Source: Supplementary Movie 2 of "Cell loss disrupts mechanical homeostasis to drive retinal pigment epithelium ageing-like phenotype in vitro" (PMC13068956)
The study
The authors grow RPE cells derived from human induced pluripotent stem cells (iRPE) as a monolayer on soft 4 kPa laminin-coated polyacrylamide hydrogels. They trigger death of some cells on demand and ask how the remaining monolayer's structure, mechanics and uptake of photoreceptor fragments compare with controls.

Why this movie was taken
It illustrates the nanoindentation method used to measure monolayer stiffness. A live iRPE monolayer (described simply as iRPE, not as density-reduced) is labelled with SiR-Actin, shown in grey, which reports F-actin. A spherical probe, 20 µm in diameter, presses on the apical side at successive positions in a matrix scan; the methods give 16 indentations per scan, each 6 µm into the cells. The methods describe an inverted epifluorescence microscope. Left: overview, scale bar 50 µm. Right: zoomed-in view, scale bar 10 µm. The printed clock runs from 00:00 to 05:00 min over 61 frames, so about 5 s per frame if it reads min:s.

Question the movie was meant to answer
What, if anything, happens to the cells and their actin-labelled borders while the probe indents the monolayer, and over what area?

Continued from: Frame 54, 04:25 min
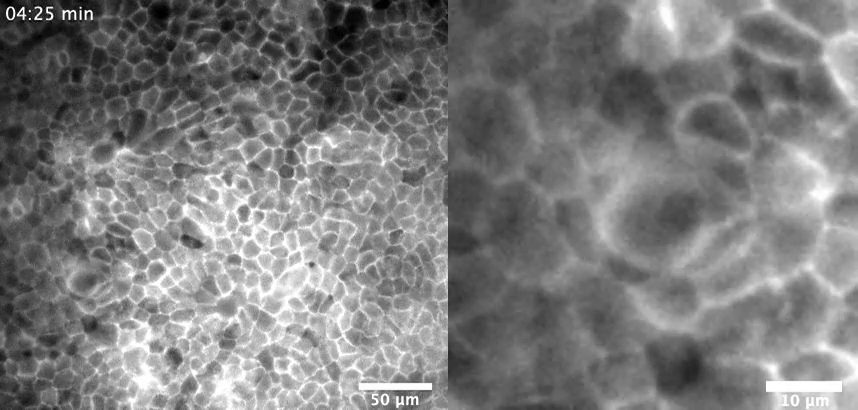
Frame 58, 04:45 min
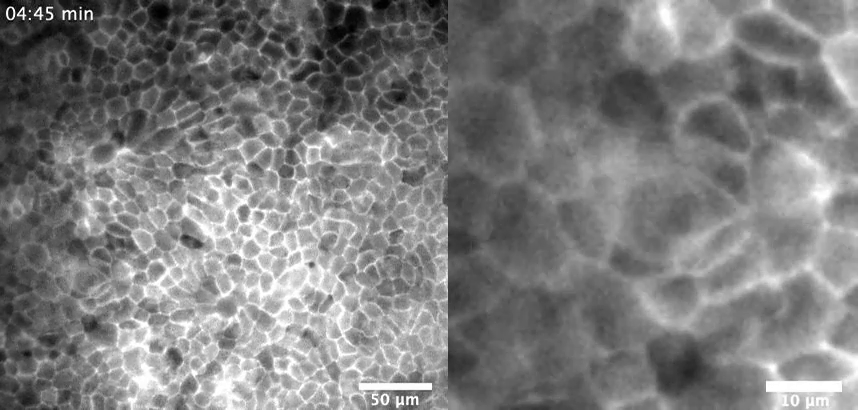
The monolayer holds its eighth load through 04:40, then mostly springs back within 5 s. During the hold the pit keeps its position and width, about 10–11 µm inside its F-actin rim. Only the squeezed small cell thins slightly, to about 2 µm, so creep is again minor. By 04:45 the rim is gone and the small cell has thickened to about 3 µm. The two elongated cells straighten and separate into distinct outlines, and the cell outside the opposite rim widens into a sharp-cornered wedge. A straight border reappears across the edge of the former pit.

These cells stay joined, so the cortex again seems to have bent and largely rebounded. A faint dim dip remains, and the small cell is only about half as thick as at 04:15, so recovery is not complete.

The rest of the overview mosaic keeps its shape, and SiR-Actin shows no clear sheet-wide drop here. Losing the rim is therefore local geometry rather than dimming. After the second and third presses the drop came one frame later than release, so the probe may still be close, or lightly touching, and holding the remaining dip.

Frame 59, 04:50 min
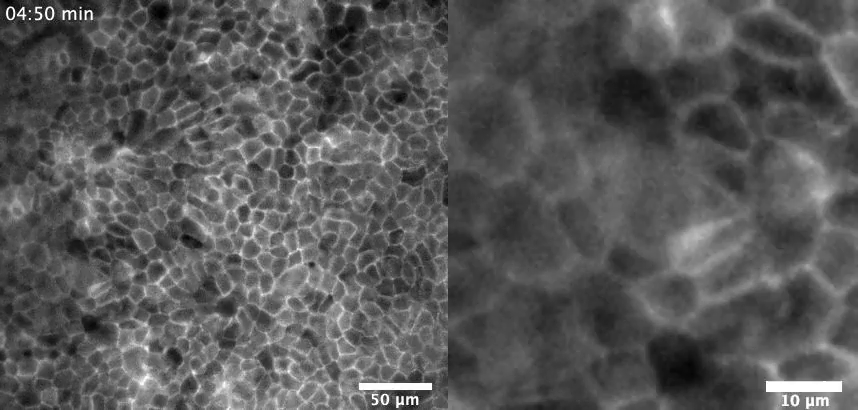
The monolayer relaxes further from the eighth load, but not completely. In the zoomed area, the dim dip and the rounded outline around it, still visible at 04:45, fade into even grey haze. The small cell that had been squeezed thickens to about 4 µm, still well short of the roughly 6.5 µm it had at 04:15, before this press, with the focus of surrounding cells little changed. The two elongated cells stay side by side, with the same neighbours. Some strain therefore probably remains 10 s after most of the rebound. No border bows clearly, so a ninth contact is not evident.

SiR-Actin now falls by nearly 30% in scores of cells, while their shapes stay the same and border contrast barely drops, so loss of probe-related light remains likelier than F-actin loss. The drop comes one frame after the rim vanished, as at 01:15 and 01:50, and the dip disappears with it. The simplest reading is that the probe was still withdrawing at 04:45; slow settling of fluid, cortex or gel could look the same. Dark interiors here still have intact borders, which argues against new gaps.

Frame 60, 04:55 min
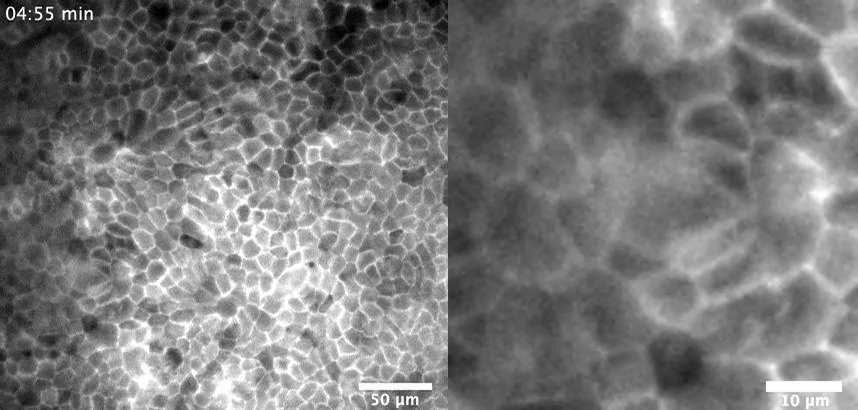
The monolayer is probably starting a ninth load. In the zoomed area, the grey haze left after the eighth press gives way to a shallow oval dip beside the two elongated cells. The nearer elongated cell loses its broad bright end and looks narrower, and the small cell at its tip flattens. The probe is probably starting to push the apical cortex down and aside. Without a dark pit or a complete actin rim, contact is likely but unproven, and the added light blurs these faint edges. Borders around the dip remain continuous.

SiR-Actin rises strongly in scores of cells, mostly in the middle and lower overview and little at the top corners. These cells keep their corners and neighbours, and nearly black interiors turn grey. A rise 5 s after a sheet-wide drop was also seen at 02:30 and 03:05, so light returned by the descending probe remains likelier than F-actin assembly. Visible strain is again confined to a few cells.

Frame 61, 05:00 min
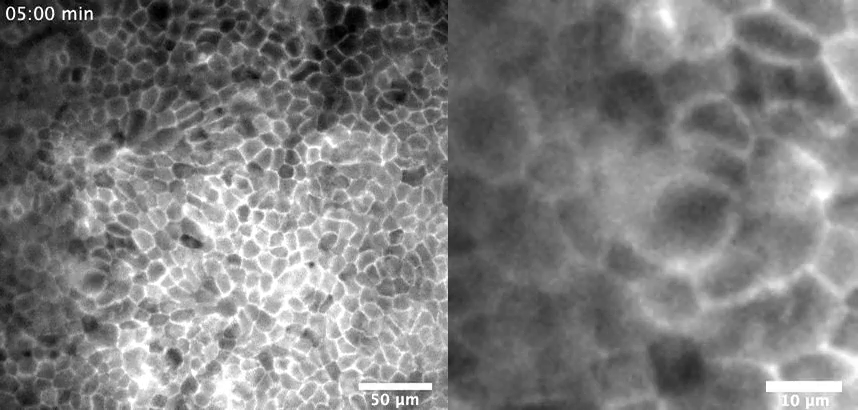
The monolayer takes its ninth load, confirming the contact suspected at 04:55. Within 5 s the shallow dip becomes a round pit about 10 µm wide, bounded by a diffuse F-actin rim that is brightest on the side of the two elongated cells. The nearer elongated cell loses its outline into that rim, the farther one is shortened and bends around it, and the dark cell beside the rim narrows from about 8 to 5 µm. The rim is probably cortex pushed aside and tilted into overlap. Sheet-wide SiR-Actin barely changes here, so the pit is not a brightness artefact.

The pit forms 35 s after the eighth, as the eighth did after the seventh, fitting a regular scan step. The nine sites lie only about 2–5 µm apart: four in a line, a sideways step, four back, then another sideways step. The sphere's contact patches must therefore overlap, and the same central cells have been pressed repeatedly.

The movie ends under load, so this recovery is not seen. Across the presses, the strongest distortion stayed within roughly 20–25 µm, with border shifts fading to background about 15–18 µm from the pit centre. Borders bent without visible rupture, although nanoscale junction damage would be undetectable.

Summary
The RPE monolayer bears load as a joined sheet, with actin-backed cell borders on a compliant gel. After a quiet start (00:00–00:10), nine local deformations appear every 35 s or so, so nine of the sixteen planned presses are probably covered. The sites trace a back-and-forth scan in steps of about 2–5 µm, so contact patches overlap and the same central cells are pressed repeatedly.

Each full load appears within 5–10 s, sometimes after a shallow dip that is probably light contact, holds for 15–20 s with little creep, and mostly rebounds within 5 s (00:35, 01:10, 02:25, 03:35). Later presses look like clear pits about 10 µm wide inside a diffuse F-actin rim, probably cortex tilted into overlap. The ninth is still loaded at the end.

SiR-Actin also rises and falls over about 200 µm while border contrast barely changes. This is a veil of light, probably returned by the probe, not F-actin turnover. Focus also drifts across the tilted sheet and shifts suddenly at 04:15, so some changes of outline are optical.

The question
Cells under the probe are pushed down and aside. Their borders bow, blur and form a rim, neighbours are squeezed into wedges or strips, and most of the shape returns on release. The strongest distortion is roughly 20–25 µm across. Borders shift by about 1–1.5 µm near the pit and by under 0.5 µm beyond 12 µm from its centre, and the shift is lost in background by 15–18 µm. Deformation therefore reaches about one cell beyond the approximately 18 µm contact patch expected from geometry. The best evidence is 00:10–00:35, 00:45–01:10, 04:20–04:45 and 05:00.

The movie answers clearly that deformation is local and largely reversible. It answers only partly over what area: one widefield plane misses shallow vertical sinking. No border visibly ruptures, but small junction damage, force and stiffness cannot be read here.

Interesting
Recovery may become less complete as presses accumulate. After the first press the centre matches its earlier outline as well as distant cells do. After the eighth, a small squeezed cell is about 4 µm thick at 04:50, against about 6.5 µm at 04:15, although distant cells match well. Residual strain is likely but unproven, because local defocus and haze also alter outlines. Confocal stacks with a junction marker, plus an unpressed control, would test it.

Release can look two-phased: a faint dip lingers at 01:45, 04:10 and 04:45 and fades 5 s later. At 01:45 and 04:45 the probe-related light also persists until the dip fades, so the probe may simply still be withdrawing. Viscoelastic settling remains possible; synchronised force and height traces would separate them.

Elongated cells radiate around a small centre in a persistent rosette away from the pits. The study's companion movie describes such rosettes around cells being extruded after induced death, so this one might mark an earlier extrusion. The pattern is fairly certain, its origin a guess. A death reporter would show how such rosettes form, and indentation there whether they are stiffer.

